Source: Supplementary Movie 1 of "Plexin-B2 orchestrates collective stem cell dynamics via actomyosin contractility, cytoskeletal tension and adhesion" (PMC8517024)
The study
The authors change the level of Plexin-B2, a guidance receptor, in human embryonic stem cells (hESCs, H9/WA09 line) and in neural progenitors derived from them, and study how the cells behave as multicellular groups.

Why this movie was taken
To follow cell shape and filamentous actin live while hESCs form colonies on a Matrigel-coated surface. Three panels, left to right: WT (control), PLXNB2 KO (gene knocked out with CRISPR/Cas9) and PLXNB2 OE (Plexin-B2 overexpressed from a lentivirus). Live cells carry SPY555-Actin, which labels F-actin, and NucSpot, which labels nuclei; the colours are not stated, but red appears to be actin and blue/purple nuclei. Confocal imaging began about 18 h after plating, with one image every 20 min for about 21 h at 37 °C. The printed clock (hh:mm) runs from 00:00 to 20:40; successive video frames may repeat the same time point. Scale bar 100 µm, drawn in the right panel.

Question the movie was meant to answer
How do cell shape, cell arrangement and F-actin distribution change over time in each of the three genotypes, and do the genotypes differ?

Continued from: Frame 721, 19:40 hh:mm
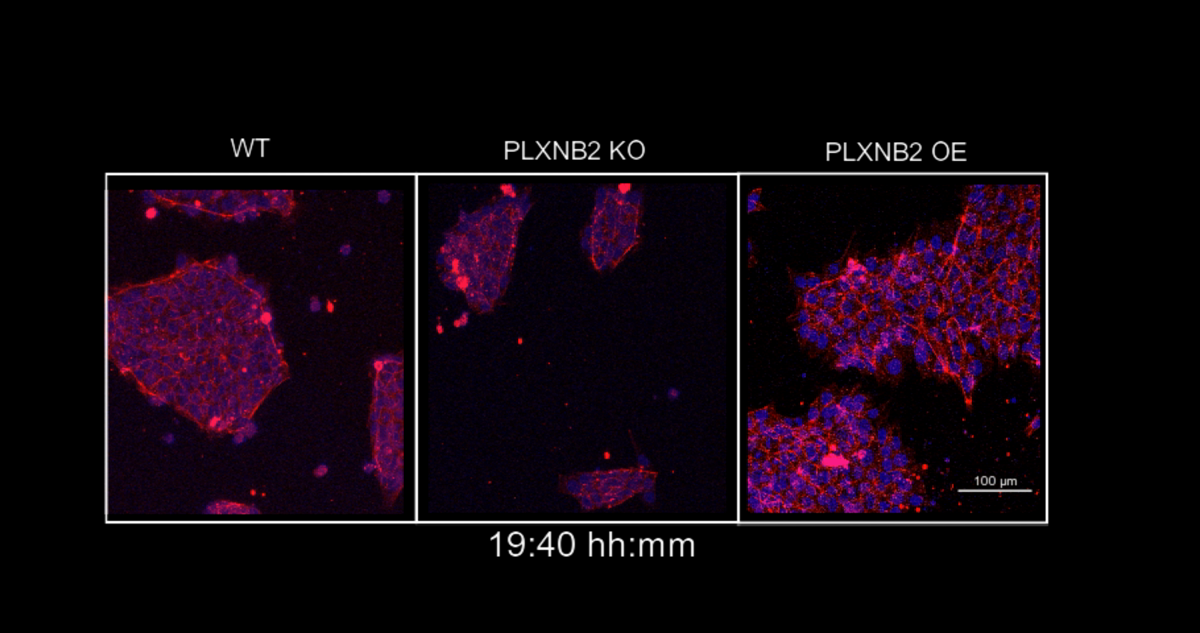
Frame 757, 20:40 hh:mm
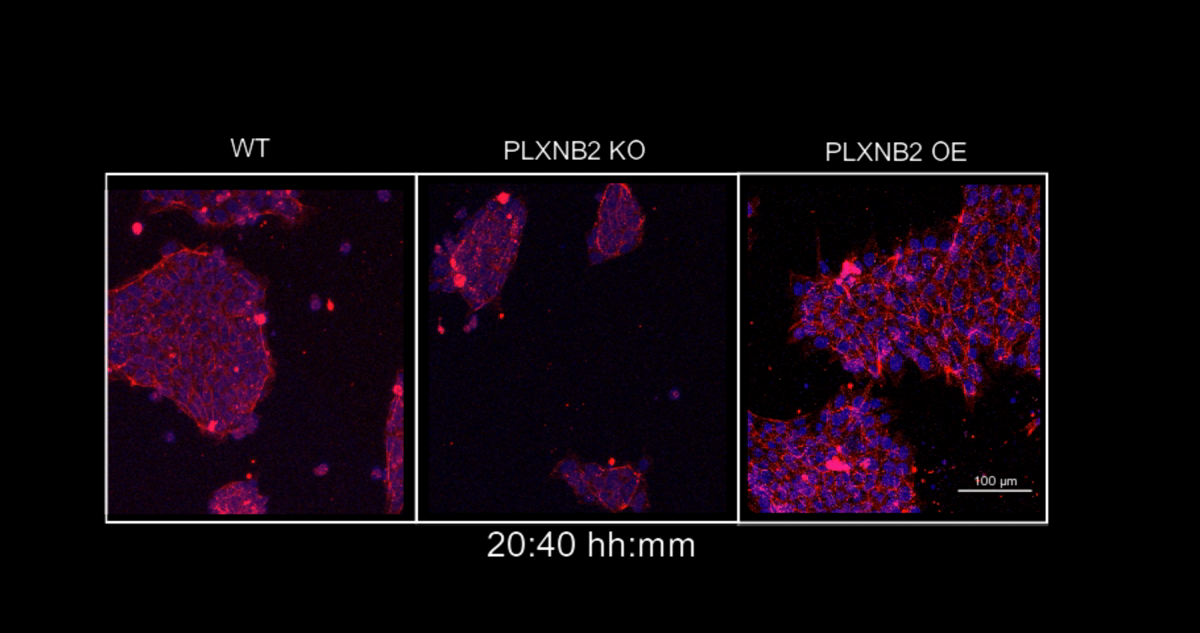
Cell groups are still trading footholds as the recording ends. OE cells keep the loaded arm: its tip holds through 20:20 and draws back only about 5 µm by 20:40, while the bright F-actin focus there fades and the bundles leading to it shorten. The foothold is probably losing load rather than failing outright. The lower-left group meanwhile pushes a spiked lobe toward the central mass, narrowing the gap again without a clear junction.

WT cells hold the colony's sharp right corner through 20:20, then absorb it into a convex flank within one step, while F-actin cables fan toward its lower end, where grip probably persists. KO cells lose most of the lower island's thin spike, splay that island, and sharpen the upper-right island's lower tip.

Over the movie, all genotypes contract, re-spread and build F-actin cables. Cell-covered area in the WT and OE fields shrinks until about 04:00–05:00 and then grows, by about 2.4-fold in WT and 3-fold in OE, whereas KO changes little. WT ends with F-actin brighter at its rim than inside, KO has little or no rim bias and OE is slightly weaker at its rim. Plexin-B2 may shift the balance between edge and interior tension, but single fields cannot exclude density effects or cells entering the view.

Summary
Human embryonic stem cells behave here as a contractile, adhesive collective: junctions join neighbours, Matrigel adhesions hold the margins, and actomyosin probably pulls on both. At 00:00 all genotypes form stretched cords, with OE the most continuous network. By 01:20 WT and KO bridges have failed and the upper OE cord has parted, leaving groups that shorten, re-spread and swap pointed footholds, often within 20–40 min.

OE groups reconnect by 03:40–04:00, and by 08:00 form broad sheets linked by a bridge that narrows, shortens by 10:40 and fills out by 12:20. WT groups probe a gap, join at 13:00, merge by 14:20 and capture a small group by 16:20. KO cells also join, into a chain by 05:20 and one column by 14:20, but otherwise remain in small islands. F-actin cables form along edges in every genotype and are repeatedly lost, suggesting that tension is continually redistributed between margins, junctions and adhesions.

Two phases emerge. Cell-covered area falls until about 04:00–05:00 in WT (about 21,000 to 16,000 µm²) and OE (28,000 to 21,000), then rises to about 39,000 and 62,000 by 20:00, partly because cells enter the field. KO stays near 13,000–17,000. Mean F-actin signal roughly halves in all three, consistent with flattening, though bleaching would look the same.

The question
The movie answers this partly. It clearly shows cords becoming islands or sheets (00:00 to 05:20), and F-actin shifting between long bundles, margin cables and cell-border mesh. Genotype differences are suggestive. Late on, WT has a large colony with smooth, cable-lined stretches of margin; OE has the most extensive sheets, with spiky, irregular edges; KO has small, separate islands. From 18:00 to 20:40, F-actin 2–6 µm inside the margin is about 1.2 times the interior level in WT, 0.9–1.0 in KO and 0.85–0.9 in OE. The WT edge bias develops late: its ratio is about 0.8–0.9 between 04:00 and 11:00. Yet KO cells still contract, build cables and join, so none of these abilities strictly requires Plexin-B2. Single fields, unequal starting density, cells entering from outside the field and no force measurement prevent assigning these differences to Plexin-B2 level.

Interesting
1. Cords break up in all genotypes by 01:20. A shared trigger, perhaps ROCK-inhibitor removal if one was used, could raise contractility. The timing is clear, the cause a guess. Test: maintain or wash out the inhibitor while imaging phospho-myosin and measuring traction.

2. WT margins come to carry the strongest F-actin, whereas OE nuclei often lie at or beyond the brightest cables, near spiky margins (10:40, 15:00). In other work, human pluripotent colonies are encircled by a contractile actin fence joining large edge adhesions (PMC6802214). The WT edge resembles this, and both loss and excess of Plexin-B2 might weaken or delay it. Confidence is moderate for the difference in these fields and low for the cause, because colony size and focus differ. Test: z-stacks, myosin and paxillin staining and laser cuts of cables across density-matched colonies.

3. WT tips approach at 11:00–11:20 but join only at 13:00, and an OE contact seen at 19:20 is lost by 19:40. New contacts may need to mature before bearing load. Confidence is moderate for the timing, low for the mechanism. Test: image tagged E-cadherin and vinculin at many encounters, with E-cadherin blocked or myosin inhibited.

